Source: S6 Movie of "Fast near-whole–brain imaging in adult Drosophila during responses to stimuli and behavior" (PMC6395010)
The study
The authors use light field microscopy, which captures a whole volume in each camera exposure, to record calcium or voltage signals from nearly the whole brain of head-fixed adult flies that can walk, groom or rest on a ball.

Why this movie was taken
It belongs to a set of recordings without external stimuli in which the sensor is placed in different classes of neurons. Here the calcium sensor GCaMP6f (brighter when calcium rises) is expressed in dopamine neurons with TH-Gal4. Left: camera view of the fly from the front, with its legs on the ball, under infrared light. Right: simultaneous brain fluorescence, reconstructed in 3D and shown as a maximum projection along z, in grey. The movies were preprocessed (motion correction, removal of slow background and bleaching, denoising), so brightness shows change rather than raw fluorescence. The z-axis is 40 degrees from the anterior-posterior axis. Calcium was recorded at up to 100 Hz; this movie's exact rate, playback speed and scale are not stated.

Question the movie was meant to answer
Is activity of dopamine neurons related to what the fly is doing, and if so, when and where in the brain?

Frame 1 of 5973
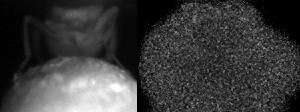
The fly's dopamine system is a small set of neurons, on the order of a hundred or so cells in the TH-Gal4 pattern, whose axons branch so widely that they reach much of the central brain. From other work, TH-Gal4 covers clusters such as PPL1, PPL2 and PPM3, which supply the mushroom body, central complex and neighbouring premotor neuropils, but it misses most of the PAM cluster that carries many reward signals. When these neurons fire, calcium enters through voltage-gated channels, drives dopamine release and brightens GCaMP6f; dopamine then acts mainly through G-protein-coupled receptors to tune learning, arousal and locomotion. The experiment asks whether this activity rises with spontaneous walking or grooming, and whether it does so across the whole population or in particular regions.

At this moment the fly stands with both visible forelegs spread to either side and their tips on the ball, a posture that fits rest but could also be one instant of a step. The dopamine neurons show no coordinated calcium rise: the brain holds only fine, even speckle, with no neuropil standing out. Because slow background was removed, this means no detectable departure from baseline, not silent neurons; tonic firing would be invisible here.

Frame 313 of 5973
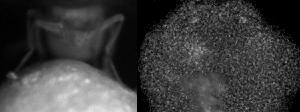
The dopamine system fires one broad bilateral burst with the fly's first movement, then smaller one-sided responses with further ball shifts. A dorsal pair of spots brightens as the ball starts to creep, with a faint central patch in one hemisphere. Calcium then rises on both sides in lateral neuropil, central patches, compact spots and a small dorsal midline ring, and fades as the legs stop. Most of the burst therefore follows the start of movement, as motor drive or sensory feedback would produce, although GCaMP6f is too slow to exclude earlier firing.

A second, weaker ball shift brings back a central patch mainly in that same hemisphere. Now a leg lifts, the ball's front moves the opposite way, and the patch in the other hemisphere brightens. The two hemispheres are thus driven unequally, perhaps according to turning direction.

The dorsal pair also flares several times while the legs hold nearly still, so it does not need movement. It may be mushroom body-associated processes or cell bodies.

A diffuse ventral midline patch has grown in the stillness, perhaps dopamine processes in the gnathal region, but its smooth texture could reflect tissue movement or denoising.

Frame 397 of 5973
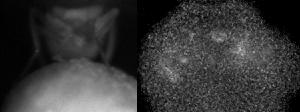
The dopamine population completes a second broad, bilateral burst that spreads from one side. The central patch present as the leg lifted is joined, as the ball turns, by the opposite hemisphere, lateral neuropil, paired compact spots and a small ring near the dorsal midline. The ring is probably the ellipsoid body, which TH-Gal4-positive PPM3 neurons supply in other work [PMC2848596]; activating such neurons promotes locomotion there. The burst peaks while the legs are still stepping, then reaches baseline while they hold one pose. The fade probably reflects firing that stopped with the movement, followed by calcium clearance and GCaMP6f's own decay.

When the fly shifts again, the response is weaker and starts in the other hemisphere's central patch as the ball's front moves the other way, then adds the ring, one lateral patch and a compact spot. Dopamine neurons thus combine shared and lateralised recruitment, and the side now fits ball direction in successive movements, which favours turning or side-specific stepping as the cause.

The dorsal pair goes dark during the burst, and the ventral patch subsides after it.

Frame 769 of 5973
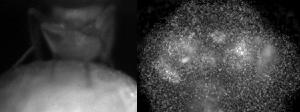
The dopamine system lets its response lapse, answers one leg adjustment on one side, then enters a long stillness before another broad burst. Soon after the earlier response fades, a brief leg shift brightens only the central patch of one hemisphere, again the one expected from the ball's direction. Small movements can therefore recruit a part of the burst population alone. A still smaller leg shift later brings almost no central response.

While the fly then stands, the dorsal pair flares repeatedly on both sides, sometimes with a second, lower spot, and the ring and lateral neuropil stay at baseline. These dorsal processes or cells therefore follow a different drive.

The next onset is visible. As the legs begin to shift, the dorsal sites are bright and a central patch appears in one hemisphere; recruitment spreads to both hemispheres as the ball turns, and now calcium is high in lateral neuropil, the compact spots and the dorsal midline structure. The burst reuses earlier sites, so the same neurons are probably recruited each time.

The ventral midline patch builds slowly through the stillness, before the ball turns, so it has its own time course; tissue motion remains an alternative.

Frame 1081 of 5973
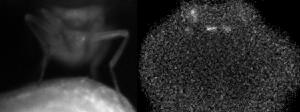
The dopamine population keeps its burst going for as long as the fly keeps moving, then falls quiet. Calcium peaks more than once as stepping continues: lateral neuropil is strongest while the legs reach widely, it dims during a brief slowing, and the ring and one central patch then return with the next leg swing. That patch, in a single hemisphere, is the last to respond as a leg is drawn in, so the sites are not locked together. Unusually, both dorsal sites and a compact ventral midline spot are bright within the burst, so dorsal activity is not always shut off by movement.

The fly next extends one foreleg sideways and plants it while the ball barely moves, and no burst follows. The burst therefore needs more than a small leg adjustment.

During the stillness, the dorsal pair flares repeatedly, mostly on both sides. A thin transverse band then appears just dorsal to the position of the dark ring. Its shape suggests one layer of the fan-shaped body, which wake-promoting dopamine neurons supply in other work [PMC5732226]; its activity without movement or ring signal suggests a separate input.

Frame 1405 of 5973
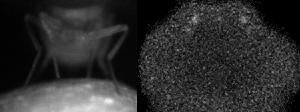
The dopamine population fires another burst with the next movement, then stays quiet through a long stance. As the ball turns and the legs reset, a central patch brightens in one hemisphere while the transverse band is still visible; recruitment then spreads to both hemispheres, the compact spots and the ring, and is almost gone once the legs are planted. The response is weaker than the largest earlier ones, as expected if recruitment scales with how much or how long the fly moves.

With the ball then still, the ventral patch grows, spreads to one side of the midline and vanishes. It overlaps with two inner legs coming down from beneath the head onto the ball. These are probably the forelegs, so the outer legs I called forelegs earlier may be midlegs. Gnathal dopamine activity during that action or tissue motion could explain the patch.

The dorsal pair flickers during this stance, then brightens on both sides once all visible legs are planted, and dims and returns weakly. This bilateral activity in stillness supports a drive separate from the broad bursts.

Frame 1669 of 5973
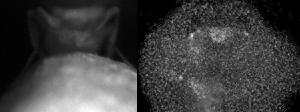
The dopamine population fires its broad burst at both posture changes in this interval and is quiet between them. The first begins with both dorsal pairs of sites bright and a faint central patch in the same hemisphere as the stronger lower dorsal site. As the legs reset and the ball turns, calcium then rises in the ring, compact spots and lateral neuropil, and nearly vanishes once the fly holds still. The second starts the same way, with the same central patch as a leg lifts, and spreads while the ball rises against the head.

Now it is already fading: lateral neuropil has dimmed on both sides while the ring and compact spots remain, so the ring outlasts its neighbours. Near the peak the ring has a dark centre, as the ellipsoid body would. Recruitment is stronger on one side in both bursts, and a ventral streak on that side brightens as this burst falls, as if other neurons join late.

Between bursts, the inner legs come down again and the dorsal pair brightens with a neighbouring spot. The ventral patch grows before the ball rises, so it does not depend on the broad burst, though tissue motion remains possible.

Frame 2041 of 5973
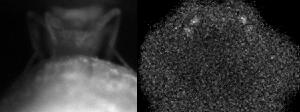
The dopamine population drops out of its broad burst quickly, then a separate dorsal set becomes active while the fly stands almost still. The midline structure fades last, soon after lateral neuropil, although the outer legs stay flexed and the ball remains close to the head. Since that posture persists without the burst, the burst follows the movement rather than the held pose.

The ventral signal outlasts the burst, shrinks to a compact spot beside the midline and fades over the early part of the stance, in which an inner leg, probably a foreleg, comes down onto the ball. Gnathal dopamine activity remains plausible, but tissue motion is not excluded.

The dorsal pair then flares several times, rising and falling together in the two hemispheres, and a second, lower site joins in the later flares, first and most strongly in one hemisphere. The tight left-right coupling suggests shared bilateral drive, probably to PPL1 terminals in separate mushroom body vertical-lobe compartments, though cell bodies remain possible. The lower site follows only some flares, so the two sites are not one structure.

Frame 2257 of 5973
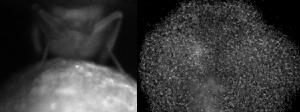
The dopamine neurons pass from mirrored dorsal activity straight into a movement response, then answer two later shifts on one side. As a leg lifts and the ball turns, both dorsal pairs are bright and a central patch appears in one hemisphere; calcium then rises on both sides in lateral neuropil and the compact spots, strongest around that first patch. The ring is hardly recruited, so a bilateral response can spare it. The dorsal pair and the central signal fade as the legs settle.

A smaller shift brings a faint patch in the other hemisphere. When the fly shifts again, now, that hemisphere's patch is stronger, and the ball's front moves opposite to its direction in the first movement. The side of the central response has now matched ball direction repeatedly, so turning or side-specific leg action is the likely cause.

Between the shifts, with the ball and outer legs nearly still, dorsal activity is brief and one-sided.

The ventral midline signal builds and persists while structures beneath the head, inner legs or mouthparts, change shape. Gnathal dopamine activity during such action remains plausible, as does tissue motion.

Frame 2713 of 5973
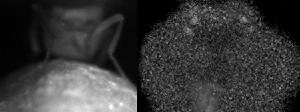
The dopamine neurons let the one-sided central response lapse and return to dorsal activity while the fly stands. The central patch fades with the stance held, so it was tied to the movement rather than to the pose. The dorsal pair then flickers through a long stillness, at one point with the thin transverse band just dorsal to the ring's position. In other work two PPL1 types show slow spontaneous calcium oscillations [PMC5732226], which could explain such activity at rest, though these flares are irregular and the match is a guess.

A small movement breaks the stillness: a leg lifts, the ball turns slightly, and a diffuse central patch joins the bright dorsal pair in one hemisphere, without ring or bilateral spread. Small adjustments therefore recruit a local part of the burst population. The dorsal pair is dark afterwards.

Now the pair is back, after the second site had lit alone in one hemisphere, so the second site is recruited unevenly.

The ventral signal has also returned. The structures beneath the head changed earlier without it, so their position alone does not produce it; gnathal activity and tissue motion both remain possible.

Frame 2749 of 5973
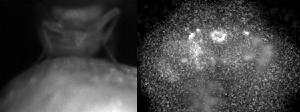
The dopamine neurons go from rest-type activity to the broad movement burst in the order seen at earlier onsets, and this start is the clearest. As the ball begins to spin and a leg lifts, the mirrored dorsal sites are at their brightest, and only a diffuse central patch in one hemisphere has joined them. The ring, compact spots and lateral neuropil then rise on both sides and peak while the legs keep changing pose. Movement is therefore under way before most of the burst appears, which fits motor or sensory feedback driving it, although GCaMP6f's rise time could hide earlier firing.

The dorsal sites fade as the burst builds. In other work, dopamine neurons of different mushroom body compartments behave oppositely, some active during walking and others suppressed [PMC5732226]; a similar switch is plausible here.

The lateral neuropil now dims more than the ring, although the posture is still changing. The ring's dark centre again favours the ellipsoid body, probably supplied by PPM3 neurons.

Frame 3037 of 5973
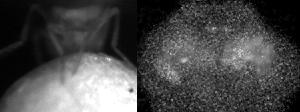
The dopamine neurons end the burst, then fire three further responses with three movements, and their parts separate more clearly. With the fly standing, the ring and one compact spot fade last, then nothing remains. When the legs swing and the ball drops, a strong burst returns with a clear ring and one dominant central patch, and it is dark again once the fly stops. The dorsal site then brightens mainly in one hemisphere.

The next movement brings the same pattern: central patch first in the same hemisphere, then ring, compact spots and lateral neuropil. After a short pause with a dorsal flare, the fly steps once more, and this time the opposite hemisphere leads. Now, with the legs spread wide, lateral signal is strong on both sides, yet there is no ring, only a thin band along its dorsal edge, at the site I attributed to the fan-shaped body.

The ring thus joins bursts led by one hemisphere far more readily than those led by the other. Input tied to movement direction could explain this, though uneven labelling or viewing angle could add to it.

The ventral signal persists through the first stance and fades around the next movement, so it does not need walking.

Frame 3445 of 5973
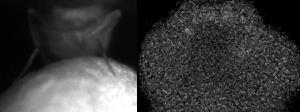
The dopamine neurons continue their movement response through further steps, settle into a long period of rest-type activity, then respond on one side when the fly moves again. The strong lateral signal persists on both sides as stepping continues, joined by the dorsal pair and finally by the ring, and everything fades as the legs are drawn in.

With the stance then fixed, the dorsal pair flares many times, usually on both sides, sometimes stronger on one, and with a second site in only some flares. Repeated events in an almost unchanged stance suggest intermittent internal drive, probably to PPL1 neurons.

The pair is still bright as the ball turns and a central patch appears in one hemisphere. The dorsal pair then darkens while the patch persists through two small ball shifts in the same direction, and a leg reaches onto the ball's front. Now only a trace of the patch and of the second dorsal site remains. Recruitment stayed mostly on one side, so a one-sided response can run its course without spreading into a full burst.

The ventral signal appears weakly during the stance while the visible legs are motionless, so leg movement cannot explain it there.

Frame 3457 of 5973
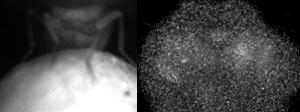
The dopamine neurons extend their one-sided response into bilateral recruitment, in the order seen at earlier onsets. The inner legs come down onto the ball as the dorsal pair and second site are bright and the central patch strengthens in the hemisphere opposite that second site. The dorsal sites then go dark, while the compact spot, lateral neuropil and faint midline structure rise on both sides. One-sided central neurons therefore respond early, before recruitment spreads, though GCaMP6f's rise time could affect the order.

The dorsal pair is bright both in stillness and at this movement's start, so it may mark the transition into movement rather than rest alone.

During the spread, a mark on the ball's front moves toward the head with little sideways shift, so forward stepping is likely at this moment. The lateral bias had begun with the sideways ball shifts just before, and calcium outlasts such brief shifts, so the bias probably carries over from that turn. The ring is weak, as in other bursts led by this hemisphere.

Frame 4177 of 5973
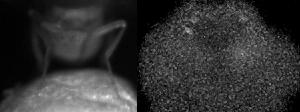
The dopamine neurons finish the burst, fire three more with three further movements, and now begin another. After a short stillness, a leg movement brightens one central patch, which grows before the ring, compact spots and lateral neuropil flare on both sides; the ring and the band above it are the last to fade. At the next movement the ball's front goes the other way, the opposite patch leads, and the burst is again broad, with a weaker ring. The alternation ties the leading hemisphere to ball direction, as expected for neurons carrying a turning or side-specific leg signal.

A long stillness follows. The dorsal pair flares repeatedly on both sides, usually with a second site in one hemisphere, and the burst sites stay dark. When the ball turns, a moderate response spreads from that hemisphere's central patch and fades quickly.

Now the second dorsal site is bright, the pair is faint, and a diffuse central patch has appeared in the opposite hemisphere, with no wider recruitment yet.

The ventral signal spans the second burst, then shrinks to a compact spot beside the midline. That fixed site favours a real gnathal process or cell; the diffuse part could still be tissue motion.

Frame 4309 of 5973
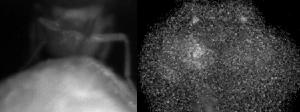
The dopamine neurons complete the sequence begun in the last frame, in two pulses. The one-sided central patch strengthens as the ball turns and the dorsal sites darken, and recruitment spreads weakly to both hemispheres; it dims, then rises again with a second leg swing and ball turn in the same direction. The early patch stays the strongest site in both pulses, which fits its link to movement direction. As in other bursts led by this hemisphere, the ring is barely recruited. Once the legs and ball hold still, only a trace of the patch remains, then nothing.

With the ball still, the second dorsal site lights in one hemisphere, and then both pairs of sites brighten as an inner leg changes position beneath the head. Now the ball has turned and risen, and a strong central patch occupies the opposite hemisphere; the ball moved too far between views to read its direction. The upper dorsal pair persists while the second sites are dark, the reverse of the earlier order, so neither set simply clears calcium more slowly.

The diffuse ventral signal also returns faintly; tissue motion remains possible.

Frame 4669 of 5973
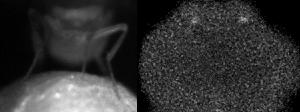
The dopamine neurons turn the one-sided patch into a full bilateral burst, then run ventral and dorsal activity while the fly stands. As the legs keep stepping, the ring, compact spots and lateral neuropil on both sides rise to a strong peak, the first clear ring since the leading side switched back. The burst fades as the ball drops from the head and the legs stop.

The ventral signal is already spreading while the inner legs are still changing position, and it stays wide for a time as they come together beneath the head. The legs then hold almost motionless with their tips close together, so this is a stance rather than foreleg rubbing. The ventral signal fades within that fixed pose, so the pose does not sustain it. Slow gnathal dopamine activity, or tissue motion that relaxes slowly, could explain it. The burst sites stay at baseline throughout.

As the ventral signal disappears, the upper dorsal pair flares, first mainly in one hemisphere and then strongly on both sides. Now it is weaker and slightly favours the other hemisphere. The second site takes little part, which supports separate, intermittent drive to the two sites.

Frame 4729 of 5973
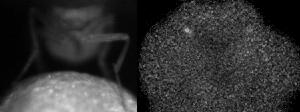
The dopamine neurons go through another dorsal-to-broad transition, then reactivate one dorsal site as the response fades. As an inner leg leaves the ball and the outer legs begin to shift, both upper dorsal sites brighten with a second site and a central patch in the same hemisphere. Earlier onsets showed same-side and opposite-side pairings, so the second site does not set the leading side.

Recruitment then spreads to both hemispheres while the upper pair is still faintly active, so the switch is a gradual overlap. This spread is visible before the largest leg swing, while the ball has moved only slightly, so strong ball rotation is not required to start it; motor drive or feedback from the first leg movements could.

The later-joining hemisphere becomes stronger and dims last. The ball's movement explains this: its front first creeps one way, with the first patch leading, then swings the other way as the opposite patch takes over. Side preference therefore follows direction within a single bout. No clear ring appears.

With the legs replanted, the second dorsal site is bright in one hemisphere and the upper pair is dark, again supporting separate drive.

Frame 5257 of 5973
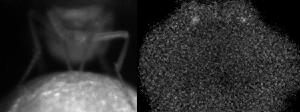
The dopamine neurons let the movement response lapse completely and return to rest-type activity. The last trace in the lateral hemisphere and the second dorsal site go dark as an inner leg comes down onto the ball. With the ball and all legs then nearly motionless, the upper dorsal pair flares several times, at first mainly in one hemisphere, later on both sides, and the second site joins only some flares. Repeated flares in one stance support intermittent internal drive, probably to PPL1 neurons, with loosely coupled sites.

The ventral signal builds slowly while both inner legs rest on the ball with their tips close, and declines before they part. The legs do not move during its rise, so it is unlikely to report foreleg rubbing. As it declines, a small leg shift coincides with a brief, sharp, branching process at the compact spot beside the midline. Its neurite-like shape and speed differ from the diffuse patch, so at least this element is probably a real gnathal dopamine neuron; tissue motion could still produce the patch.

The ring and lateral neuropil remain at baseline, as expected in a standing fly.

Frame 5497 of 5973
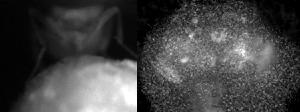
The dopamine neurons fire three responses in this interval, each with a change of ball position, and the stronger side follows the ball. As the legs draw up and the ball turns, a central patch leads in one hemisphere with weak lateral signal on both sides and almost no ring; it fades as the fly pauses. When the ball next turns, its front moving the opposite way, the other hemisphere's patch leads and the burst is broad, with the ring and compact spots. It fades once the stance is held.

Now, after the legs swing and the ball's direction has reversed again, the first hemisphere is the stronger. These repeated reversals make side-specific motor drive or feedback during turning the likely cause. The ring is present in both broad bursts, with a darker centre that favours the ellipsoid body, so a burst led by this hemisphere can recruit it when movement is vigorous.

The upper dorsal pair is bright as the second response fades and fainter in the third, so the switch between rest-type and movement-linked neurons is not strict. Between bursts, the second dorsal site lights first, then the pair.

The ventral signal grows during that pause, without ball movement; tissue motion remains possible.

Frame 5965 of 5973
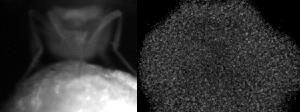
The dopamine neurons end the last broad burst and spend the rest of the recording in rest-type activity in a standing fly. The burst lasts a little longer, then the lateral neuropil, central patch and ring all fade soon after the ball stops, while an inner leg is still changing position beneath the head. Burst neurons therefore again fall silent, or return to tonic firing, before all leg action ends.

The ventral signal, with its compact spot beside the midline, lingers and fades over the first part of the stance. It sometimes accompanies such leg adjustments but has also appeared without them; tissue motion is still not excluded.

With the stance then almost fixed, the upper dorsal site lights first in one hemisphere, the second site follows there, and both members of the pair later flare strongly. One small leg shift during this time brings no central response. Another bilateral flare comes shortly before the end, so the final quiet is only a gap between flares. This pattern again favours separate, intermittent internal drive, probably to different PPL1 neurons, which continues as long as the fly stands.

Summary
TH-Gal4 dopamine neurons are few, but their axons branch through much of the central brain, so their firing can reach learning, arousal and motor circuits together. GCaMP6f reports their calcium changes; tonic firing would be lost with the removed background.

Two main patterns alternate. Whenever the fly moves its legs enough to turn the ball, central patches brighten and, in larger movements, bilateral lateral neuropil, compact spots and often a midline ring, probably the ellipsoid body, join (331, 771, 1431, 1651, 2741, 3631, 4331, 5501). The response fades soon after the fly stops. Paired dorsal sites, probably PPL1 terminals in the mushroom body vertical lobes, flare intermittently while the fly stands (1364, 1901, 3391, 4661, 5771), are often bright at movement onset (2721, 4681), and usually go dark as movement proceeds. A slow ventral midline signal, perhaps gnathal, follows neither pattern closely; its diffuse part could be tissue motion.

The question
Yes: dopamine activity is related to what the fly does, differently by region. Of 18 movement onsets that followed stillness, 17 brought a clear central response; the exception (661) was the smallest. Responses without visible movement were at most faint. On average the central patches rise with the first movement, lateral neuropil close behind, and the ring slightly later. The response is strongest within the movement, as motor drive or sensory feedback would produce, though GCaMP6f is too slow to exclude earlier firing. The upper dorsal sites do the reverse, falling close to baseline during movement. Motionless stances with the forelegs together (4669, 5257) leave the burst sites dark, so grooming itself was not clearly tested. In other work, dopamine neurons are likewise broadly active in walking rather than in rest or grooming [PMC10168698]. One fly and no cell labels leave cause and neuron identity unresolved.

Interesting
1. The leading hemisphere follows the ball's direction. The difference between the two central patches correlates with horizontal ball motion (r = -0.72, 84 movement samples; expected side in 49 of 52 clear cases) and reverses within one bout (4681 to 4711). I am confident of the link to turning; which hemisphere is ipsilateral is unknown. PPM2 neurons to the lateral accessory lobe and wedge, linked to turning elsewhere [PMC10168698], are candidates. Test it by imaging and silencing them during tracked walking.

2. The ring follows one hemisphere's central patch much more than the other's (2741 and 3631, against 3041 and 4221) and can outlast lateral neuropil. Direction-dependent PPM3 input is one explanation, uneven labelling another. A thin band dorsal to the ring, perhaps a fan-shaped body layer, lights without it (1081, 2361). Test it with PPM3 split-GAL4 imaging in several flies.

3. The upper dorsal sites flare together in the two hemispheres, while the lower site joins only some flares (2031, 4661, 5151). This suggests intermittent, compartment-specific drive at rest that could affect memory or arousal. I am fairly sure of the separation; PPL1 identity is probable. Test it with compartment-specific drivers and blocked synaptic input.

